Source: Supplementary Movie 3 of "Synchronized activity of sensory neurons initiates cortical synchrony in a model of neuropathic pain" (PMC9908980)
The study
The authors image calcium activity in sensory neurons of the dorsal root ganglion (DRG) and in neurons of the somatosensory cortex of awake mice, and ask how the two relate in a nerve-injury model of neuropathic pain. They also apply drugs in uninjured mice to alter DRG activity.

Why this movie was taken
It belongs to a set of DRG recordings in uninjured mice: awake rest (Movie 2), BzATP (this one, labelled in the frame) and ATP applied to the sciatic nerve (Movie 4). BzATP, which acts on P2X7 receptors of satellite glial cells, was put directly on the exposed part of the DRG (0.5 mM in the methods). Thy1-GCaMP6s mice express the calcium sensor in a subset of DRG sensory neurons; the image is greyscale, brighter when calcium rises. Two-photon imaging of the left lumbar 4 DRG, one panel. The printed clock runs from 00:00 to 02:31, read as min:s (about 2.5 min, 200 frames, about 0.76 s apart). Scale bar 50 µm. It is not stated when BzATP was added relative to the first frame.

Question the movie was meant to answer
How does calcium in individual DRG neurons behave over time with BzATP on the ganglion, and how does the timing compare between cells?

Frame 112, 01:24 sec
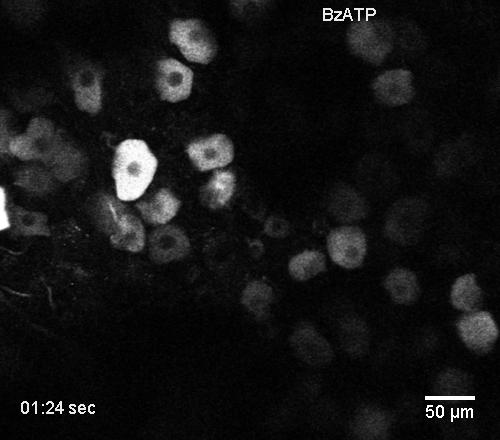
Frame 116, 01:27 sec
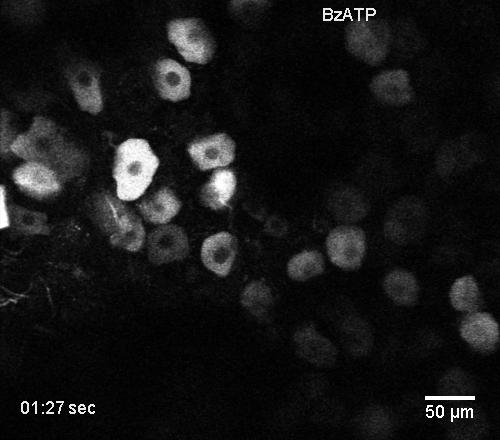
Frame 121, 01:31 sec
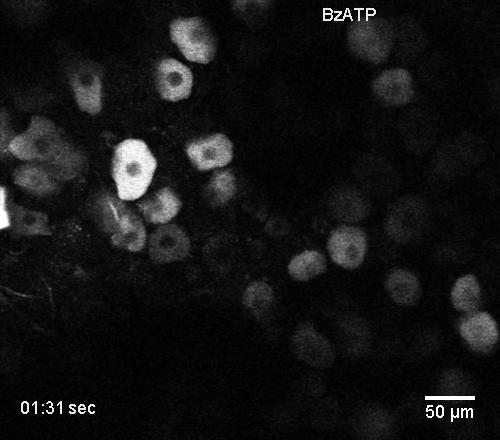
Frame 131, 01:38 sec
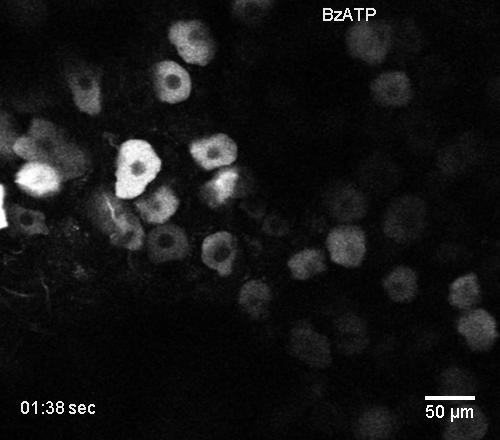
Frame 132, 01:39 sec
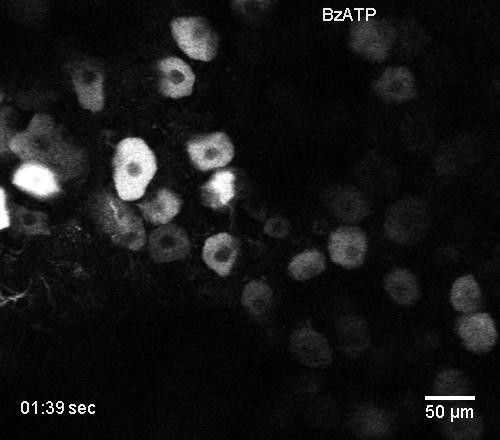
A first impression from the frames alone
The ring-shaped neuron gives a small lone burst about 2 s before three successive joint jumps. Lone rises at about 1:13, 1:25 and 1:36 each precede a joint jump at 1:15, 1:27 and 1:38. At 1:27 and 1:38 the tissue also shifts, so this afferent is active before the visible movement. By inference it may be a low-threshold afferent that senses early muscle tension or posture change, or its firing (perhaps driven by BzATP) may evoke a sensation that makes the mouse move. The second option would reverse the usual artefact argument, with neuron activity leading movement. Three repeats are few, and the first joint jump at 1:03 had no such precursor.

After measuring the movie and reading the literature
Small sensory-neuron bursts before three larger joint bursts
In one recording, a mouse sensory neuron flashes weakly 1.5 to 4 seconds before three of four larger multi-neuron flashes, but other neurons flash with it, it also flashes at other times, and nothing here shows that it predicts or causes the animal's movement.

The tests that would decide this, EMG, limb video or more repeats, do not exist for the movie, and the tests that could be run mostly came out against a meaningful precursor. The ring neuron's small burst precedes 3 of 4 joint events, but 2 of its 5 lone bursts are followed by nothing within five frames, only 2 of 8 motion peaks follow one, and within the period when the ring is active the match is not beyond chance (p = 0.09-0.32).

The bursts themselves are real. From a baseline near 15 grey levels with noise under 1, the ring reaches 27 at frame 98, 35 at 113 and 47 at 127, then 72-90 in the joint events at 100, 116 and 131-132. The dark nucleus and smooth decay mark calcium activity, not displacement. Leads are 1.5, 2.3 and 3 to 3.8 s.

The burst is not lone. In 3 of 3 cases the teardrop is already climbing and a soma at the bottom edge co-rises, faintly at 113; at 126 two more cells brighten. The bottom-edge cell is the stronger predictor: 4 of its 5 small rises precede the 4 joints (p = 0.005, circular 0.085). But it was picked afterwards, and one lead is at most a frame.

Joint events coincide with tissue motion, 4 of 4 here (p = 0.005) and 3 of 3 in Movie 4 (p = 0.015), with correlation peaking at zero lag. Displacement is large at 84 and 131, modest at 116. Motion is not raised at the precursor frames (p = 0.34) or before the joints. Shifts of half a pixel cannot be detected, so this neither supports nor excludes small early movements.

Movies 2 and 4 show the same cells, with the ring silent in both, so the pattern cannot be repeated. The BzATP recording is more mobile than either (0.49 against 0.22 and 0.27 px), one recording each.

The most economical account is one restless stretch in which movement-related or drug-sensitised afferents fire weakly before firing strongly together; coincidence is close behind. That afferent firing drives movement is untested and has no positive support.

The paper reports population level and synchrony, yet the top BzATP trace of Fig. 6b appears to be this neuron, with two of three precursors as shoulders. Supplementary Fig. 5 adds nothing on timing. Of papers opened, the nearest reports BzATP exciting DRG neurons in vivo; what remains is one cell and three events.

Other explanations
1. Coincidence of two semi-regular processes in a busy window (about 35%). For: p = 0.09-0.32 for the ring, 2 of 5 lone bursts unfollowed, growing leads, joints spaced 16, 16 and 15 frames so the three matches are not independent, post hoc choice. Against: a second cell co-fires in 3 of 3 and its small rises precede 4 of 4 joints (p = 0.005 uncorrected; circular 0.085).
2. Afferent firing evokes the movement (about 4%). For: at 131 the largest displacement follows activity. Against: no behaviour or perturbation; 67, 89 and 113 are not followed by a motion peak within 5 frames, so 2 of 5; lags of 1.5-3.8 s vary.
3. Dedicated anticipatory afferent, e.g. fusimotor preparation (about 4%). For: lead without detectable displacement at 113 and 127. Against: no cell identity; not unique to this cell; none at 84.
4. Vascular motion exciting neighbours (about 3%). PMC12140901 saw it only in injured ganglia; participating cells here are widely spaced; vessels were not measured.
5. Imaging artefact (about 2%). Against: large signal, ring shape, calcium-like decay, stable grey neighbour at 45-49. Scan order explains leads under one frame (bottom cell at 83), not the ring's 2-5 frames.

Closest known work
Nearest: PMC9330736 (opened, passages): ganglionic BzATP excites satellite glia and DRG neurons in vivo, blocked by a P2X7 antagonist. Same drug effect; no per-cell small bursts before joint events in the passages read. 
PMC6625980 (opened, passages): same awake L4 DRG preparation; 14.1% of neurons spontaneously active at rest; no precursor-to-motion analysis in the passages read.
PMC12140901 (opened, passages): vascular responses precede clustered DRG firing (24 of 58 PE-evoked), only after injury; there the precursor is a vessel.
PMC7904268 (opened, passages): human spindle afferents change before movement, but by a decrease.
PMC4023037 and PMC10942541: search openings only, leads, not tests.
Left as new: only the ordering of small and joint bursts in one field of one recording, not beyond chance for the ring.

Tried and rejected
Global phase correlation (labels are static), replaced by patchwise displacement with injected shifts. Lower-left fibre as precursor: rises at 116 and 132, with or after the joint. Tiny cell (255,250): fires often in resting Movie 2, not specific. Teardrop as predictor: precedes 4 of 4 joints but base rate is 88%. Ring rises versus motion peaks: 2 of 8. Motion raised before joints: not found. Ring in Movies 2 and 4: silent. My earlier reading that motion begins before the jump at 100 is narrowed: the shift ranks only 27-30 of 200. Literature searches for afferent activity leading movement in awake DRG imaging: no match in titles and openings.

